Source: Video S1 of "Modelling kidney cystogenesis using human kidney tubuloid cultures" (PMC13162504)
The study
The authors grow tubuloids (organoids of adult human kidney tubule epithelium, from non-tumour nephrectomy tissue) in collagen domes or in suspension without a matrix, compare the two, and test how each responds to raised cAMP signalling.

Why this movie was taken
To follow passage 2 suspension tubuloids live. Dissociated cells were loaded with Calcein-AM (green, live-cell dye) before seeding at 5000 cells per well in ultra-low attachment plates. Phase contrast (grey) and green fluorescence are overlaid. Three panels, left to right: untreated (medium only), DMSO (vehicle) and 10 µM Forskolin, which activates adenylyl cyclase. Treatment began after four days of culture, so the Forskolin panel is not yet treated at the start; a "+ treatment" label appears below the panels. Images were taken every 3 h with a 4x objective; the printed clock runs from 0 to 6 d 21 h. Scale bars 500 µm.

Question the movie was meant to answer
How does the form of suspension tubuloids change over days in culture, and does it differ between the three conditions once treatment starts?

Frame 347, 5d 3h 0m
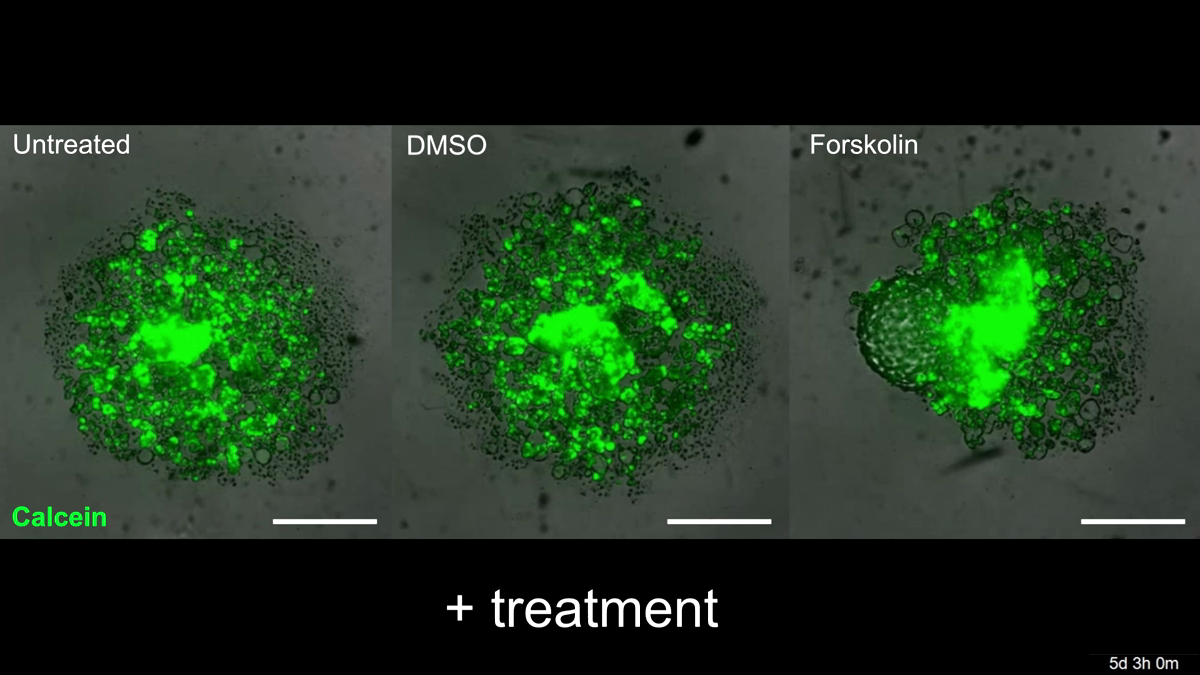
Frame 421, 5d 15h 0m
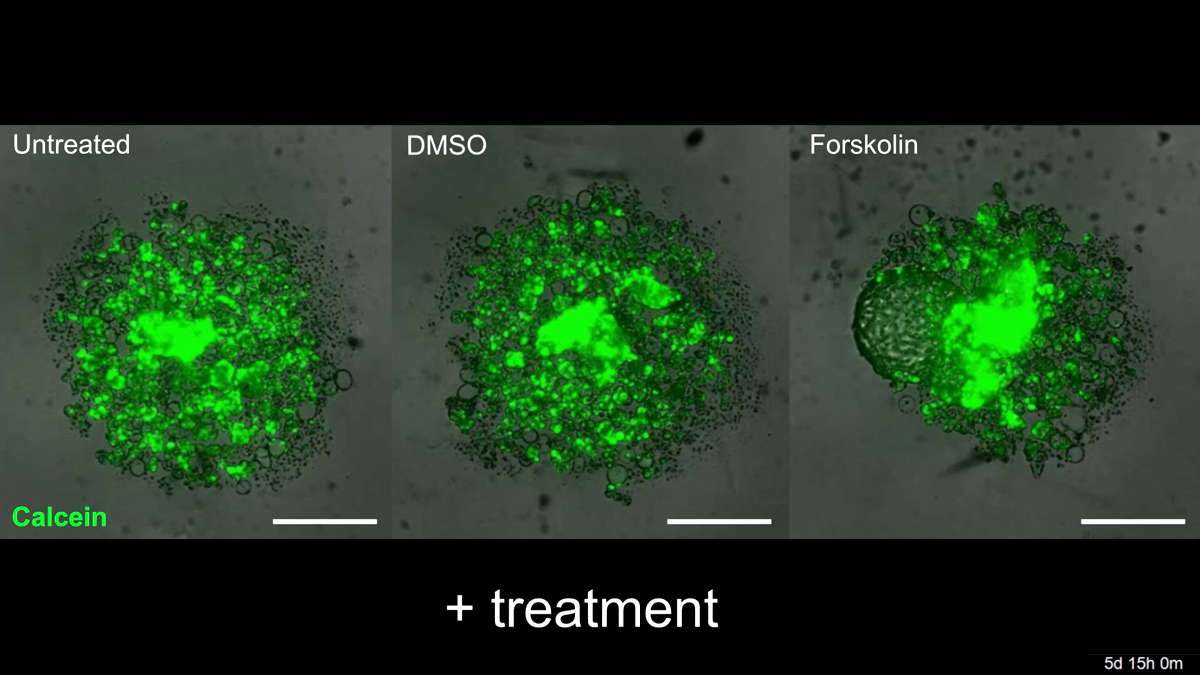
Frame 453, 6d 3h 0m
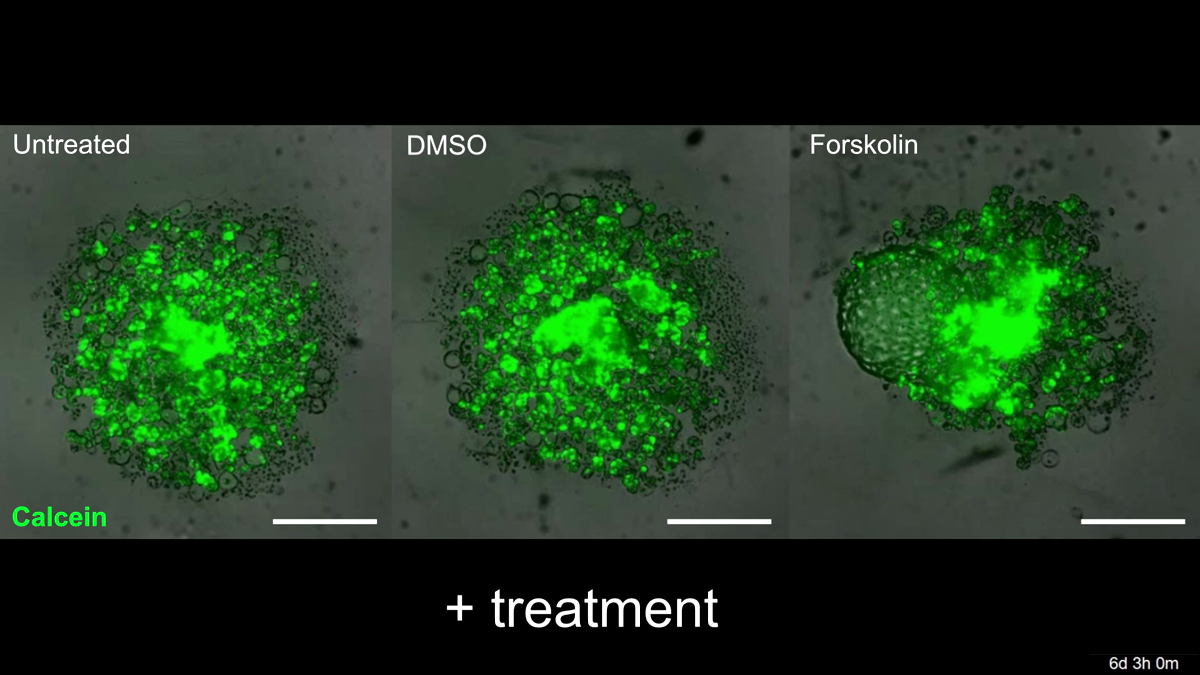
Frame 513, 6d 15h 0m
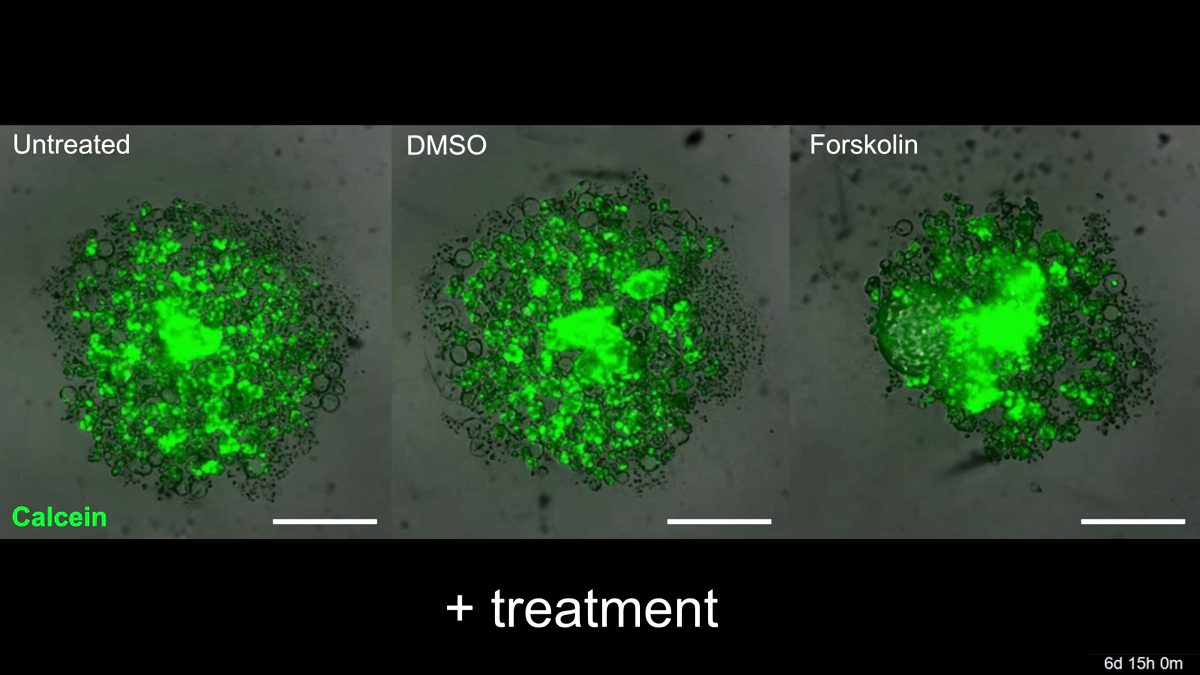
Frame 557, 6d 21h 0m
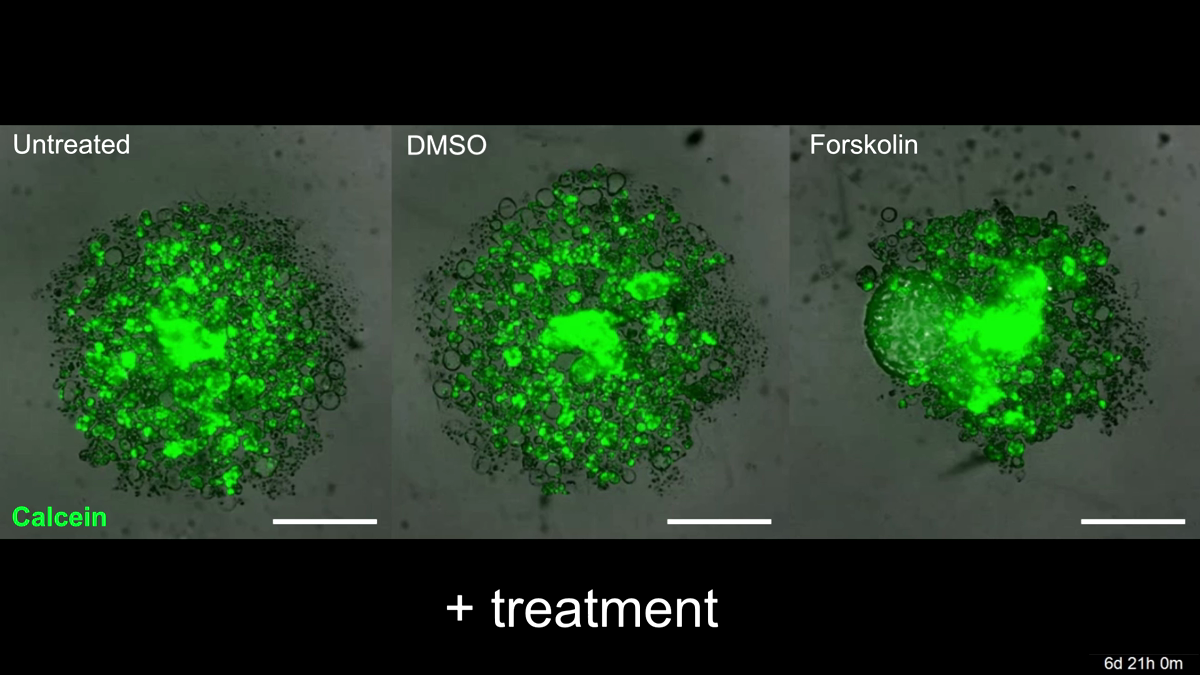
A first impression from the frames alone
One human tubuloid cyst repeatedly fills and deflates without visible loss of its wall. Frames show: the lobe inflates to about 630 µm by 4d21h, then falls and recovers repeatedly (lows about 580, 540, 580, 620, 580 and 490 µm; peaks up to about 690 µm). The neighbouring core hardly moves and the outline stays rounded. Established: cAMP drives chloride and fluid secretion in renal cyst models, and Hydra spheroids cycle through filling, rupture and refilling. Inference: a sealed epithelium secretes until junctions or wall leak briefly, then reseals. The background mentions no such cycling, and an endpoint measurement of cyst size would miss it or read it as noise. It is a single lobe, and tilting could exaggerate some steps.

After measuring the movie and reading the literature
A kidney cyst that repeatedly swells and shrinks
In one forskolin-treated well, one large cyst on a human kidney tubuloid shrank and regrew repeatedly over two days (six falls, four of them large), which is real in the pixels but already stated by the authors, who liken it to published "breath-like" movements of kidney organoid cysts.

What cannot be tested comes first. The claim rests on 1 cyst in 1 well of 1 movie. There is no 3D view, no tracer, no sampling faster than 3 h and no control cyst of similar size, so cause, mechanism and forskolin dependence are untested.

What is seen: after the treatment label a smooth, calcein-poor lobe grows beside the bright tubuloid core to about 627 µm at 4d21h and then pulses, with six falls in 14 steps, four of them large. My first fit used starting circles set by eye. A seed-free search over all circles gave the same direction in 14 of 14 steps (r=0.97), though exact sizes differ and its 6d15h value is near the search limit. Another test, a short-arc fit from a fixed seed, failed to fix the radius at all (4 of 14), while its mean rim distance followed in 13 of 14. Lobe area disagreed at 6d9h. As a sphere, the largest fall removes about 60% of volume within 3 h.

It is not an imaging artefact: fixed specks barely move and lobe size does not follow focus or background. Tilt is unlikely, since radius and vertical extent change while the core's far edge stays put, but only 3D could exclude it. Each image is held about 15 frames, so no true period can be read.

Filling followed by brief leak or rupture and resealing is the best inference. Reabsorption or contraction would look alike at this sampling. The first reader's chloride-secretion mechanism is weaker, because these cysts are reported apical-out and transporter location is unconfirmed.

The finding is not new. The source Discussion says suspension tubuloid cysts "exhibited fluctuations in size by expanding and constricting over time (see Video S1)", tied to rupture and "breath-like" movements, the wording of PMC9789147. Rupture-type size oscillation is also measured and modelled in other organoids (PMC7903752).

What is left is one contrast: PMC9789147 saw cycling only under flow and PMC7903752 mainly below 400 µm, whereas this 510-690 µm cyst cycles in a 96-well plate. With a count of one it is a lead, not a result. I score the finding as real, well measured by the first reader, and already in the source paper.

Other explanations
1) Tilt or rolling of a non-spherical lobe (about 8%): against, radius and vertical extent change in the seed-free fit while the core's right edge stays within x=1027-1041; not excluded without 3D. 2) Focus or display artefact (<2%): no link with speck sharpness or background. 3) Reversible fluid reabsorption or active contraction without leak (about 30% as cause of falls): also leaves the wall intact; 3-h sampling cannot separate it. 4) Handling around the missing images (about 10%, only for the small 5d3h fall): the four large falls lie in ordinary 3-h intervals. 5) Fit bias from adjoining vesicles: real before 4d15h and in the fixed-seed outside-in test, but two fits agree in 14 of 14 later steps.

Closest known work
Nearest: PMC13162504 (source, opened): same movie, same phenomenon, same rupture reading, no trace. PMC9789147 (opened): PKD kidney organoid cysts on a chip expand and constrict in "breath-like" movements read as rupture, also apical-out; I take it as the authors' reference 17 from the shared wording, since the reference list was not shown. It differs in PKD mutation and continuous flow, and says cycling was unique to flow and absent in its static conditions. PMC7903752 (opened): pancreas and cholangiocarcinoma organoids with size oscillations, modelled as rupture and deflation, frequent below 400 µm and much less above; this cyst is 510-690 µm. PMC10997591 (opened): over-inflated MDCK cysts burst and repair, but most stop inflating. PMC8664257, Hydra (abstract only). Left as new: one size trace, and one case in a plate without a flow circuit.

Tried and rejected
Fixed-seed outside-in circle fit: failed (4 of 14 steps; short arc and vesicles), replaced by the grid search. Drift, focus, brightness and repeated-frame explanations. Green-core centroid as motion reference: from 5d15h the thresholded core often splits and its centre jumps about 15 px in y. Whole-aggregate area: insensitive, the lobe's 14.5% steps shrink to 2.3%. A regular period: 6-h alternation is at the limit of 3-h sampling and may be aliased. Forskolin specificity: control wells show no large cyst to compare (a check for DMSO; overview frames for untreated).

